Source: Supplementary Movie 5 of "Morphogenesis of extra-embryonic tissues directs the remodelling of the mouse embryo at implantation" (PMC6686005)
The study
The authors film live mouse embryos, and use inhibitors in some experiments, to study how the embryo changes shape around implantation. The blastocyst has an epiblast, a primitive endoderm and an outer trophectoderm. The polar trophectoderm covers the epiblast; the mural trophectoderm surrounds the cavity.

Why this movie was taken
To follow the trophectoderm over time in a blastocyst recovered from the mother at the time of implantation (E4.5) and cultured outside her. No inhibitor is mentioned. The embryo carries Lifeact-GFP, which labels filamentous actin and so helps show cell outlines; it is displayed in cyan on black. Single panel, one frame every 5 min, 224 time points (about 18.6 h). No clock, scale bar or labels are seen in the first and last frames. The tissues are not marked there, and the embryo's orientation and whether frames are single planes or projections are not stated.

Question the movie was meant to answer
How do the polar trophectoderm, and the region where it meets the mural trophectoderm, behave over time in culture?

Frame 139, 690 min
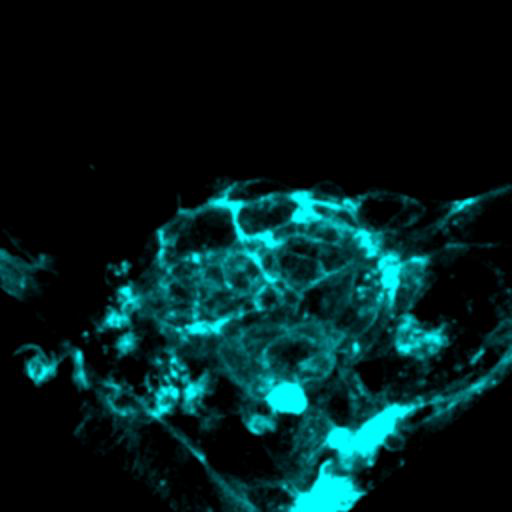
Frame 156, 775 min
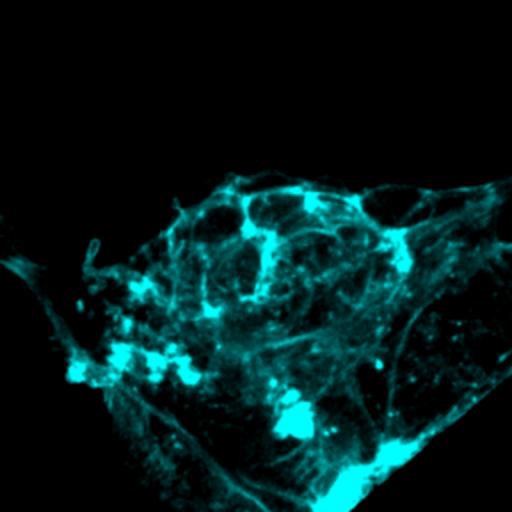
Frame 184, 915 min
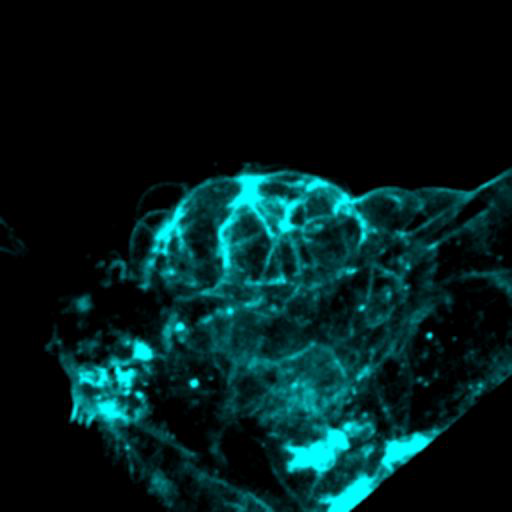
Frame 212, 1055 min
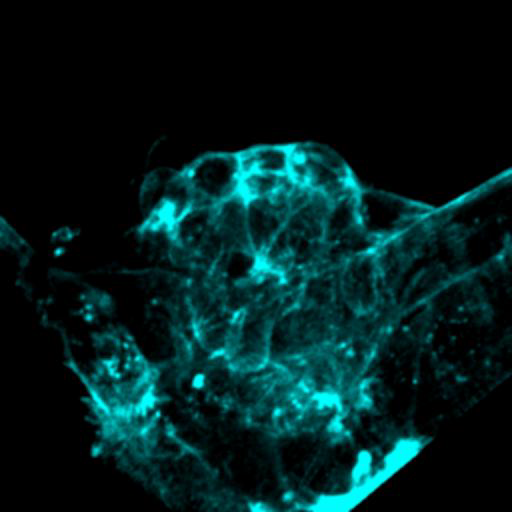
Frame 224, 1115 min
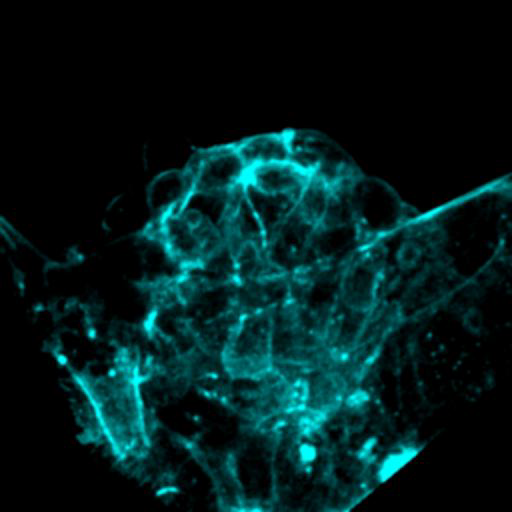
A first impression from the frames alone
A crest actin focus with tapering cells forms, then disperses without infolding. Seen: the broad crest cell narrows from view between 845 and 915 min, a strong actin focus forms at the crest with thick spokes bounding wedge-shaped cells, and it breaks up by 985 min as rounder outlines bulge outward. Inference: this could be an aborted apical constriction, in which contractility assembles but mural load or missing boundary constraint prevents folding. Lasting about two hours, it is the best candidate here for a polar contractile event. Turning or overlap of several layers could mimic it.

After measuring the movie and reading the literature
Brightening crest junction on a rising embryo dome
In one cultured mouse embryo, one bright actin-rich cell junction at the top of the tissue that will help form the placenta brightened for about two hours and then split; the apparent squeezing of the one cell measured beside it is better explained by that cell tilting over the edge of the rising dome than by a failed attempt to fold, but depth was not available to test this.

As the embryo nears egg-cylinder formation, its polar trophectoderm should thicken, constrict apically and fold inward. Did this spreading embryo try to do so and fail? The deciding tests, apical area in z-stacks, myosin and release of mural tension, cannot be run on this movie. What follows concerns one vertex and one crest cell in one embryo.

The bright star is real. Around the vertex, saturated pixels rise 2.3-fold from frame 164 to 184, then fall to 123 at frame 200 as the star splits. A tracker-free crest band shows the same peak, 252 to 781 to 319 pixels, under steady whole-frame brightness. But the star enlarges from a polar vertex already visible near frame 80, and it is not special: the opening frames have a brighter crest with spokes, and a smaller star is seen near the end.

The narrowing of the crest cell is the weak point. Between frames 168 and 186 its projected height drops from 44 to 26 px while its width stays near 60 px. The front face of the dome meanwhile moves upward about twice as fast as the outline, unlike in two comparison windows. A cell tilting over the rim predicts this; an evenly constricting apex would lose width too. One-directional contraction remains possible.

Some measurements go against tilt as the whole answer. Brightening starts around frames 163-169, before the sliding, and fades while sliding continues; there is slight sideways convergence. I therefore favour tilt for the shape change plus a modest actin gain of unknown cause, at about even odds.

Other movies do not settle it: 0 of 4 repeats the event cleanly. Movie 6 has a similar crest node, but it vanishes between consecutive frames, suggesting a plane change. Movie 8 shows foci within tissue that later folds.

The source paper prints this state in Fig. 3a as '12 h', labelled as expansion, though by eye it matches about frame 181, or 15 h at the stated interval. The text does not describe the focus. The idea behind the reader's inference is published: Ichikawa and colleagues found that cultured E4.5 embryos with high trophectoderm tension have stretched polar cells with junctional actomyosin and fail to invaginate, while releasing tension lets them constrict. That makes an aborted attempt plausible without showing that this star is one. What is left as new is the transient itself, once, with its cause untested.

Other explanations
1. Aborted apical constriction under mural load (first reader). For: local brightening that precedes the motion, wedge outlines, no folding; PMC8826647 shows that excess tension in cultured intact TE blocks pTE invagination. Against: width of the 1 measured cell kept to 186; no apical area, myosin or mural test; the dome keeps rising. ~18%.
2. Ordinary polar TE crowding/columnarisation with junctional actin, as the source reports for this stage. For: the source prints this state labelled 'Expansion'. Against: those changes are reported as lasting, the focus is transient. ~22%.
3. Rounding, division or rearrangement of neighbours (a large rounded left neighbour in frames 186-200). For: timing with the split. Against: no clear furrow, no nuclear marker. ~7%.
4. Spokes are epiblast junctions seen through the polar layer: possible for the deeper spokes, untestable without depth; can apply together with any of the above. ~3% as the sole cause.
5. Exposure change or splice: rejected by stable mean and frame correlation 0.86-0.95.

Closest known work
Nearest: PMC8826647 (Ichikawa 2022, opened by passages): E4.5 embryos in 3D gel have highly stretched pTE, junctional rather than apical actin/ppMRLC, and fail to invaginate; laser release or mural TE removal induces constriction, then invagination after ~2 h. Same: E4.5 culture with mural TE intact, junctional actin, no invagination. Different: gel culture and causal tension tests. Left as new: only the rise and splitting of one crest vertex in one embryo, of untested cause.
PMC10476174 (passages): trophoblast adhesion releases TE tension and enables pTE constriction; 2D attachment disrupts morphogenesis. No single-vertex event in passages read.
PMC6686005 (source, read): apical constriction and folding; this movie used for expansion.
PMC7816124 (passages): pTE folding by apical constriction; no aborted event in passages read.
PMC10157138 (passages): Lifeact imaging with cortical actin accumulating in the centre of the ExE and polarity inversion instead of folding; internal, whereas here at the outer crest.
PMC7403717 (abstract opening only): Drosophila constriction pulses that relax when not ratcheted.

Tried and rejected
Global intensity/splice artefact: rejected. Watershed of the crest cell before frame 168: fragmented, not used. Fold-rise from frames 156-160: not relied on, because the tracker mark is off the node. Left-right vertex distance as a constriction measure: 75 px at ~100 to 60-64 px at 160-192; it shrank before the focus grew and did not change during it, and the right tracker partly sits on the rim. Largest-blob uniqueness test: noisy, can merge with the rim; saturated area agrees that early frames are brighter. Movie 6 as a clean repeat: rejected for the one-frame disappearance.

